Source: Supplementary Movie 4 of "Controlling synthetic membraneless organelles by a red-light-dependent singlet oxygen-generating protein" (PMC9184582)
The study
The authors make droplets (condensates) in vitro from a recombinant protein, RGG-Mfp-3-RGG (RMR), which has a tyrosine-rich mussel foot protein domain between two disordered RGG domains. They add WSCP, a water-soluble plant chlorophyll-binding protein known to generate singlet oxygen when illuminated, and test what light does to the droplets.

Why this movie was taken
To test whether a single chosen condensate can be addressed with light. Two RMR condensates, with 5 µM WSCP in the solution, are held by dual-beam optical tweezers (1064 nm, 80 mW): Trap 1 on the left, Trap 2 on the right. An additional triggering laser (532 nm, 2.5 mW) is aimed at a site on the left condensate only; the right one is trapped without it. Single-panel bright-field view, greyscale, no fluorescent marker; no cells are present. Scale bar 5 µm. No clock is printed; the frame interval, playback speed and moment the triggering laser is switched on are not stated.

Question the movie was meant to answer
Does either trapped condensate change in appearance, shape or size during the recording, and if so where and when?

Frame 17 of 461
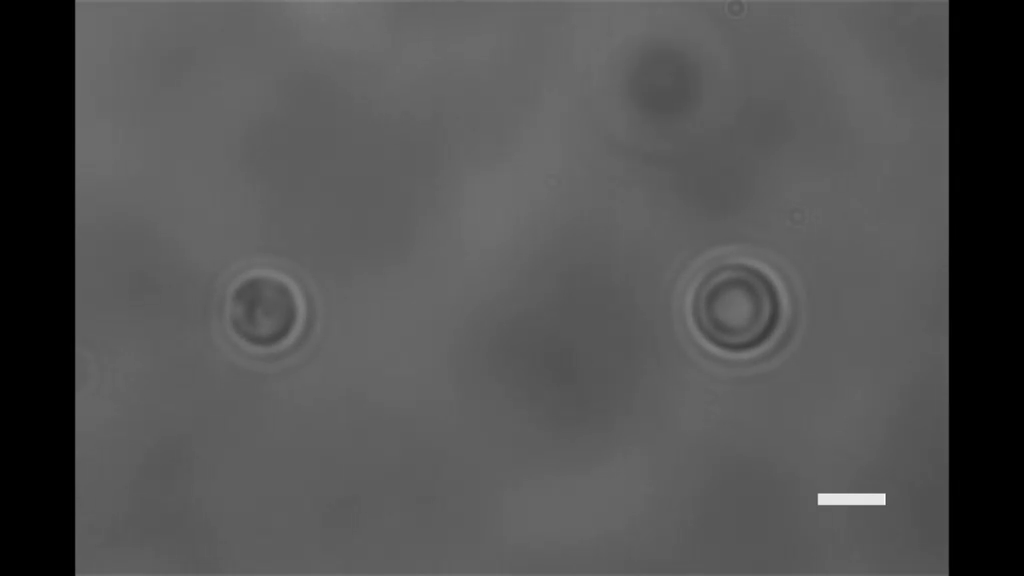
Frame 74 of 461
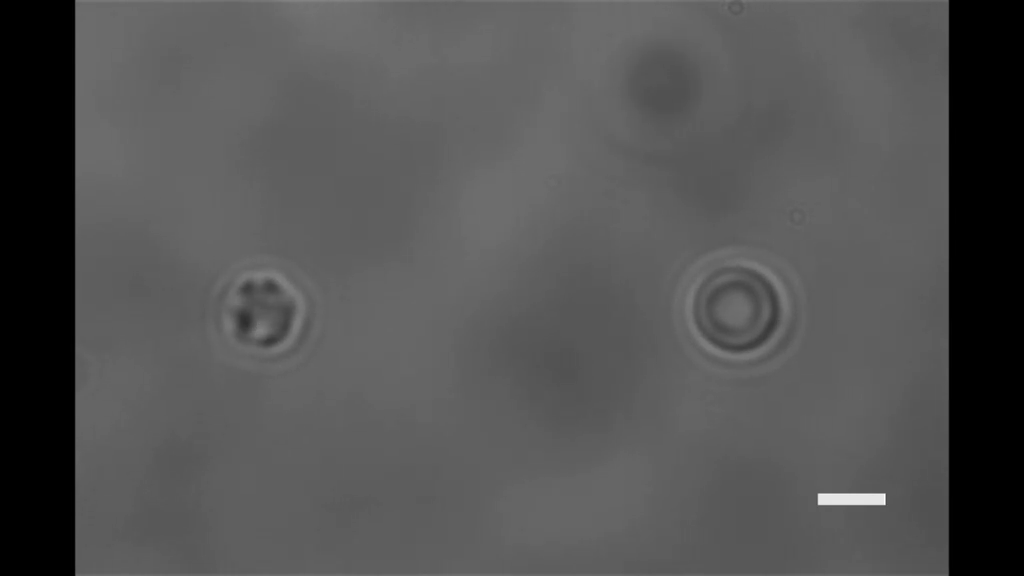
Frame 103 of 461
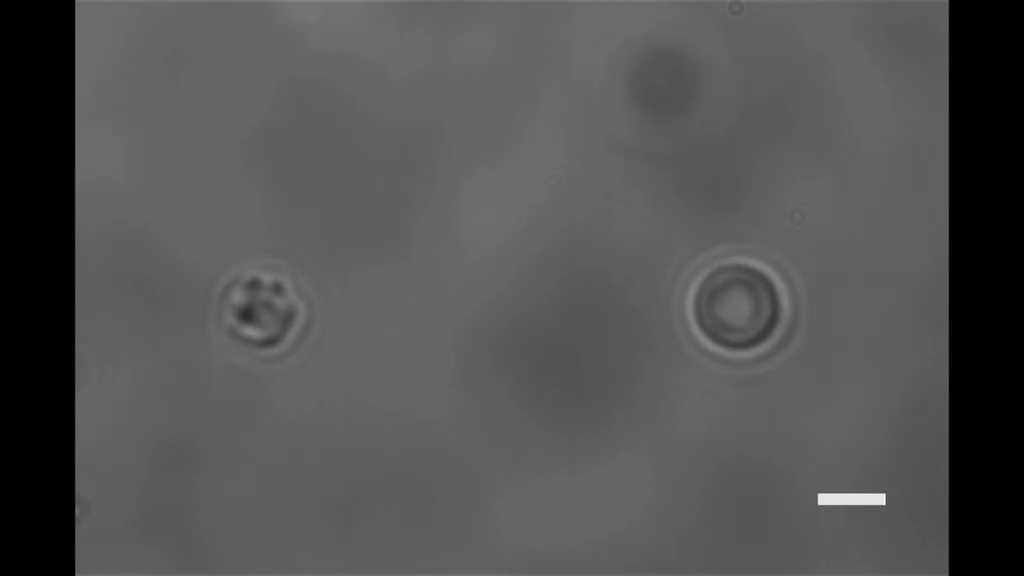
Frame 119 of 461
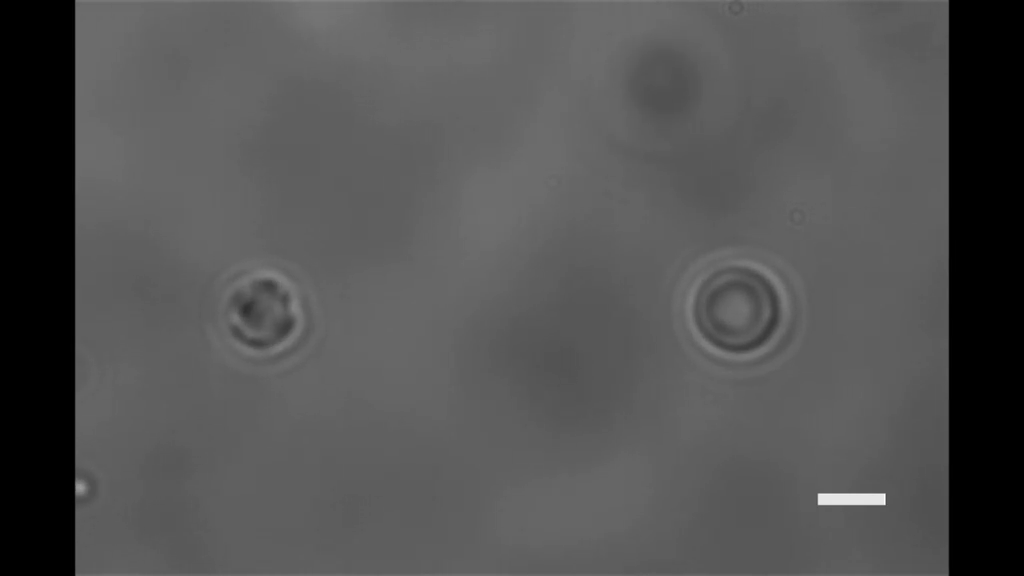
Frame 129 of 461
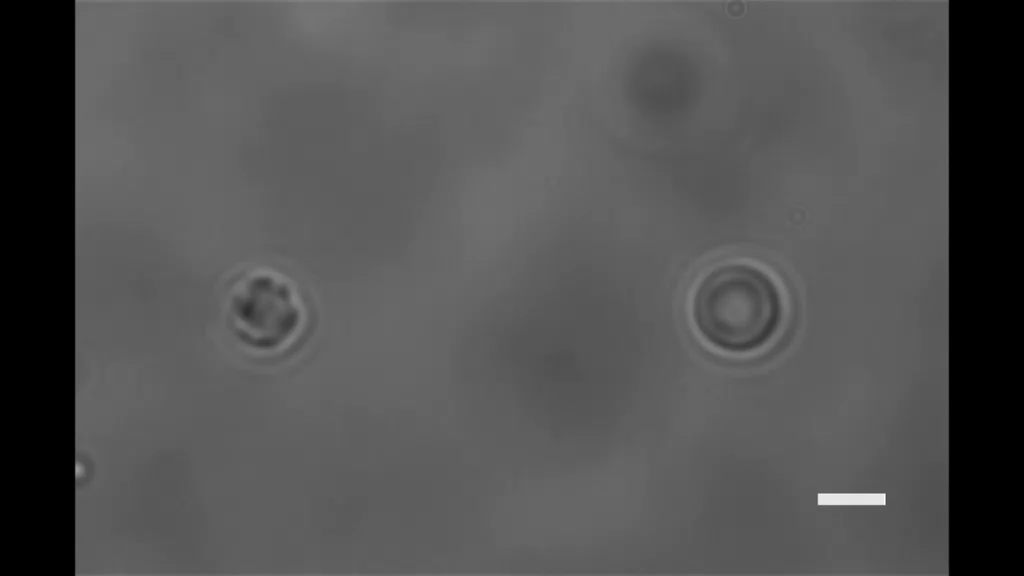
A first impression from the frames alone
One addressed condensate loses its liquid form within tens of frames while its trapped neighbour stays smooth for hundreds. Seen: the target is round and even until about frame 14, mottled on one flank by 17, lumpy by 27 and angular by 40. The right droplet keeps round rings to about frame 300. Both share WSCP and a 1064 nm trap. Known: singlet oxygen decays close to where it forms. Inference: local photochemistry turns a liquid droplet into a stiff body, probably through oxidative crosslinking. Local heating by the 532 nm beam and physical aggregation remain open, because laser onset is unmarked and there is no WSCP-free droplet under 532 nm light.

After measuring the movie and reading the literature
Laser-targeted droplet turns lumpy; neighbour stays rounder longer
A protein droplet hit by a green laser turns lumpy and keeps a fixed uneven pattern while a second trapped droplet stays round much longer, as the authors already report; in this one film the neighbour also loses a little evenness late on, for an untested reason.

What cannot be tested here comes first: nothing in the movie measures stiffness or chemistry, and I found no quencher, oxygen-removal or chlorophyll-free control in the passages read. The visible part is sound and already published.

Two protein droplets sit in optical traps about 36 um apart in one solution containing a chlorophyll protein; only the left one receives a green triggering beam. Its internal unevenness is steady for eleven frames, passes five standard deviations at frame 14 and is 3.5 times higher by frame 30, while the right droplet stays at its starting level. The left droplet alone also steps 0.44 um sideways between frames 11 and 12, which may mark the beam switching on; this is inferred.

The lumps rearrange until about frame 110. The pattern is then largely fixed: correlation with the final frame is 0.87 at frame 160 and mostly 0.91-0.98 from 200. Persistence alone proves little, since the smooth neighbour also keeps its pattern over ten frames (0.90-0.96), but a lasting non-round shape is what an arrested body would show.

The source paper describes this experiment as a liquid-to-solid transition of the chosen droplet (Fig. 5c, n=9) and shows that droplets without the chlorophyll protein do not solidify in 41 s of laser (Fig. 5d, n=2). This removes heating by the beam alone, but not heat from light absorbed by chlorophyll. Change under light repeats in 2 of 2 illuminated movies: more slowly with less photosensitizer (Movie 5) and under red light without a trap (Movie 3). Selectivity over a neighbour repeats in the only other movie that has one. The paper's gels and heat-resistance tests support crosslinking in bulk. Singlet-oxygen crosslinking is therefore likely, not proven, in this droplet. The nearest other paper opened, PMC11258780, gelates single spidroin droplets by laser with spared neighbours.

Three measurements do not fit the printed account. The neighbour is not strictly intact: its unevenness passes five sigma from frame 307 and doubles by the end, and its apparent radius falls 4.4% (visible). That is 1 of 2 neighbours, Movie 5 does not clearly repeat it, and drift or debris explains it at least as well. The target's median edge does not shrink, though the text says it does. The first change is on the left flank, while the drawn laser spot is right of centre; the drawing may be approximate.

Nothing in the main claim is new; the late neighbour change is weak, single-droplet evidence.

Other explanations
(1) Photothermal hardening through chlorophyll-absorbed 532 nm light, about 0.18 as main cause: for, the very high focal power; against, liquid condensates dissolve on heating and a 5 mW/cm2 red lamp gives similar lumps. Not excluded; the no-WSCP control does not separate it from photochemistry. (2) 1064 nm trap heating alone, below 0.03: the trapped neighbour stays smooth through frame 300. (3) Focus or axial drift of the target, below 0.03: does not create a fixed lumpy outline; but the bright-centre changes in Movie 5 and Fig. 5d look axial and inflate the Movie 5 numbers. (4) Aggregation of drifting particles, about 0.03: none seen arriving in the frames 12-40 inspected. (5) Compression, below 0.01: onset is not at a 128-frame boundary. For the neighbour's late change: axial or focus drift, or captured debris, about 0.8; slow hardening from stray or ambient light or trap heating about 0.2. The radial profile of both droplets drifts by a similar amount (about 3 grey levels by the end versus frame 130), which does not exclude a focus shift.

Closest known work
PMC9184582 (source, opened): same movie, same result, same interpretation; nothing in the main claim is left as new. PMC11258780 (2024, opened): laser pulses gelate single spidroin condensates in seconds, with unaffected neighbours that keep fusing; differs in protein, FRAP readout, no tweezers, heating proposed. Left over beyond both: only the neighbour's faint late change, one droplet. Abstract only: PMC13183982 (UV thymine dimerization in condensates), PMC11227587 (photo-triggered droplet-to-fibril peptide), PMC12606568 (chemically crosslinked RGG condensates).

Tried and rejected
First tracking with wrong centres, discarded. A registration script failed on a library argument, replaced in a check. Wide edge search flipped between rings in the neighbour; a narrow search fixed it. No brightness step marks laser-on in the whole-frame mean. Codec keyframes, focus drift and particle arrival were considered and rejected as causes of the target's change. Five literature searches found no earlier identical result. Movie 5 numbers are confounded by a bright out-of-focus look from about frame 31 in the target and a transient in its neighbour (modes 3.55 at frame 601, also 2.1 at 421). Movie 1 not viewed; per-frame focus calibration not possible.

